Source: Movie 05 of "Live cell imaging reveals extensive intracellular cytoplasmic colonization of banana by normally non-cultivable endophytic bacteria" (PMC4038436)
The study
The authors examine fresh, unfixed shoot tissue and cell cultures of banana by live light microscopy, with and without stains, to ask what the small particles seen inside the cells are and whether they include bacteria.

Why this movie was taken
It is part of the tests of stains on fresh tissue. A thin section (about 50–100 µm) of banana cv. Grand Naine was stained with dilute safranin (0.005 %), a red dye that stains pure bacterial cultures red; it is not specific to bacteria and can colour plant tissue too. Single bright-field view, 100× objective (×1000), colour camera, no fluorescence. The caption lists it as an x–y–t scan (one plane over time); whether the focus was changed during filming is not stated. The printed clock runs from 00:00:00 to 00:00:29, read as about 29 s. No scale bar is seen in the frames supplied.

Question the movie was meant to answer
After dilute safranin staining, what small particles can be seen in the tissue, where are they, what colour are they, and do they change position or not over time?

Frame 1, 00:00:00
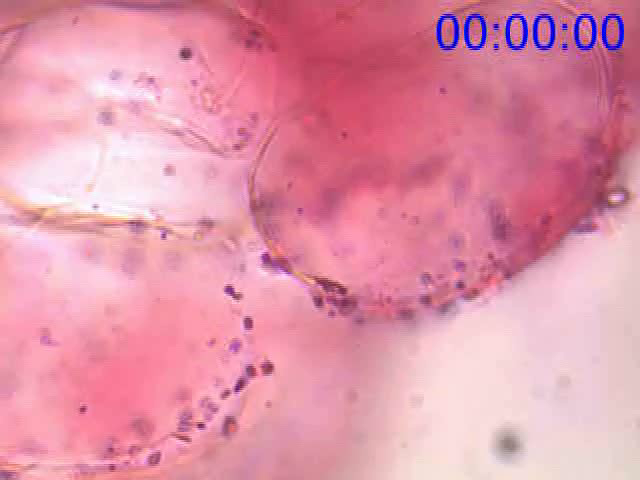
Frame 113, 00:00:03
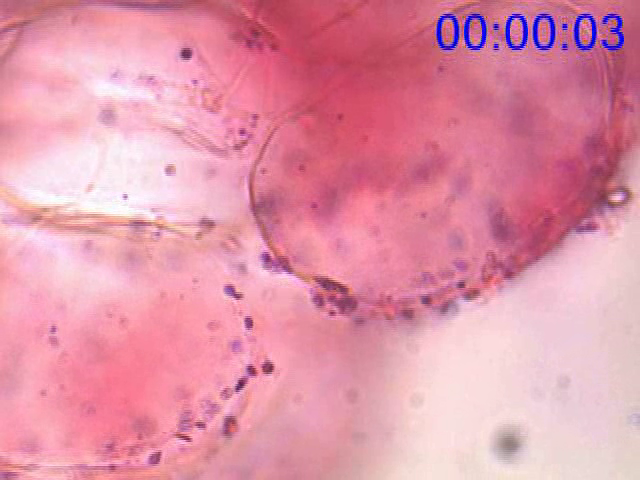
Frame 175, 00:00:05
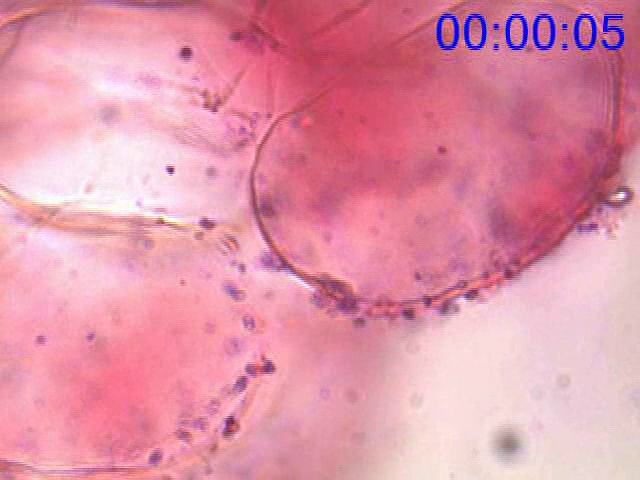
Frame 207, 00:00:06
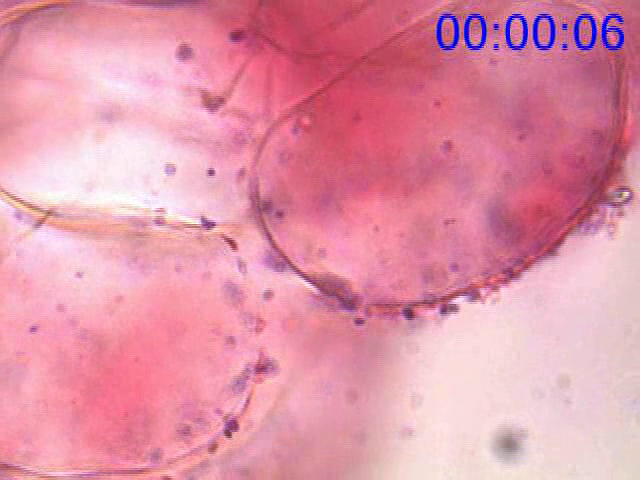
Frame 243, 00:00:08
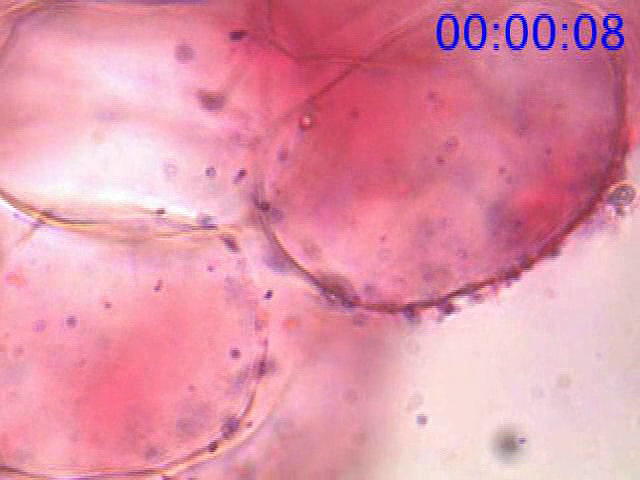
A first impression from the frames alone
A body's apparent stain colour follows the side of focus it lies on, so red and purple bodies need not be different classes. Seen: the upper chain bodies are dark purple in focus (0-3 s, 12-13 s, 26 s), violet-grey smudges when focus lies at one end of its travel (6-8 s, 28-29 s), and light red when it lies toward the other (16-24 s). The large body outside the chain is sharp and dark near 6 s but orange-centred near 0 and 16 s, on the same side as the red state. Tiny interior bodies of the lower cell, dark near 19-20 s, turn red as focus passes them near 21 s. The strongly stained cell's arc is a violet-grey smudge before focus reaches it. Inference: one rule, violet on one side of focus and red on the other, explains these cases better than dye uptake. It predicts that the orange rings beyond the chain at 6-11 s and 28-29 s lie past the end of the focal travel. This bears on the study's question because red colour was used as a sign of stained bacteria. Refractile bodies acting as small lenses or axial colour error of the objective could both cause it.

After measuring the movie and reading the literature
Stain hue shifts with focus; some specks swap
In this safranin movie most stained specks shift from violet-grey towards red as focus passes through them, and about a third cross fully from one hue to the other, because the microscope focuses blue light at a different depth from red and green.

Are red and purple specks in safranin-stained banana cells different things? This movie can speak to that because, despite its x-y-t caption, focus is swept through the tissue and back: the same images return in reverse order around frames 245 and 655. Fixed bodies can be compared with themselves.

What is seen: 227 of 288 dark spots shift towards red from one side of focus to the other; random positions give 49%. Median absorbance in R/G/B goes from 0.087/0.173/0.088 (violet-grey) to 0.046/0.115/0.121 (red). The direction holds in all three cells and on other sweeps, while a dust spot keeps its colour. But only 93 of 288 swap fully from violet to red; 130 stay on the red side and 49 on the violet side. The reader's description fits those 93, including the chain-top body; it is not general.

Cause: the best-supported one is colour error along the optical axis. Blue detail lies at another depth from red in 247 of 293 spots. A whole-image test without spot picking changes sign as focus reverses in this movie and in four of four others where focus moved. In undyed movie 1 spots shift hue one way in 182 of 239 and the opposite way on the return in 141 of 186: dye is not required, and a time lag would not reverse. In the TTC movie 34 of 36 spots shift in one direction, and crystals turn from purple to orange-brown and back. Which optical part is responsible is untested; lens-like bodies probably add to it, and no beads or calibrated steps are available.

Against the reader's wider rule: the large body is already orange-centred at its best-focus level. The near orange ring sharpens to red-brown, not purple; the far ring never comes to focus, so its prediction is untested. Focus explains about 20% of hue spread in strong spots, against about 54% between bodies, background included. Real stain differences remain possible.

The paper uses pink or red as a sign of stained bacteria; focus-dependent hue is not mentioned in the text and figures examined. Axial colour error is textbook optics, and the nearest opened paper measured it for Gram-stained bacteria by holography. This is a known kind of artefact, shown here in a new setting. It gives one caution: judge a speck's hue at its own best focus. It does not show whether the specks are bacteria.

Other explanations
1. Refractile bodies acting as small lenses: contributes (~0.45 as an addition, ~0.07 as sole cause). For: large body and rings have bright orange centres with dark rims. Against as sole cause: the median body stays darker than its surroundings in all channels on both sides, and strongly absorbing TTC crystals behave the same way. A bead test would separate them; not possible here.
2. Real hue or dye differences between bodies: ~0.5 that some are real, and compatible with the main explanation. For: ~54% of R-B variance is between bodies (background included); 130 of 288 are red on both sides and 49 violet on both sides. Against as cause of the shift: the same fixed body changes with focus and reverses.
3. Change of dye over time: <0.03; reverses with focus and occurs undyed.
4. Camera or compression colour lag: <0.03; would not reverse with focus direction; dust constant.
5. Background gradient or selection bias: <0.03; random positions 49%, all background classes positive.
6. Overlapping bodies at different depths: explains some exceptions, e.g. near ring beside a violet body, not a common direction in three cells.

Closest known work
Nearest opened: PMC10475072, multispectral holography of Gram-stained bacteria. Same: wavelength-dependent axial displacement, even with an apochromat, biases what is seen of stained bacteria. Differs: holograms of smears, bead-corrected; no red/violet exchange in bright field or plant tissue. Left as new: only the demonstration in these banana movies and the caution for their red-stain evidence.
PMC3928359 (opened): bright-field beads reverse contrast across focus; one wavelength, no colour.
PMC8967353 (opened): same lead author, safranin sections on the same microscope model; passages found do not discuss colour versus focus.
PMC4455319, PMC7912260: seen in search only, not opened.
Axial colour error of lenses is established textbook optics.

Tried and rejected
Time-dependent staining, channel lag and background bias: rejected. Peak position of the best-matching colour frame as a size of the offset: unstable, pinned to zero in two movies and off-range in Movie 4; only the sign asymmetry is used. Tracking of one round body in Movie 4 failed and gives no number; replaced by a 36-spot count. Fixed-coordinate profiles for two chain positions were mis-centred. Movie 2: no focus sweep to test. A first run of the added tests returned only a picture and was repeated. Literature searches for focus-dependent stain hue gave no direct match.

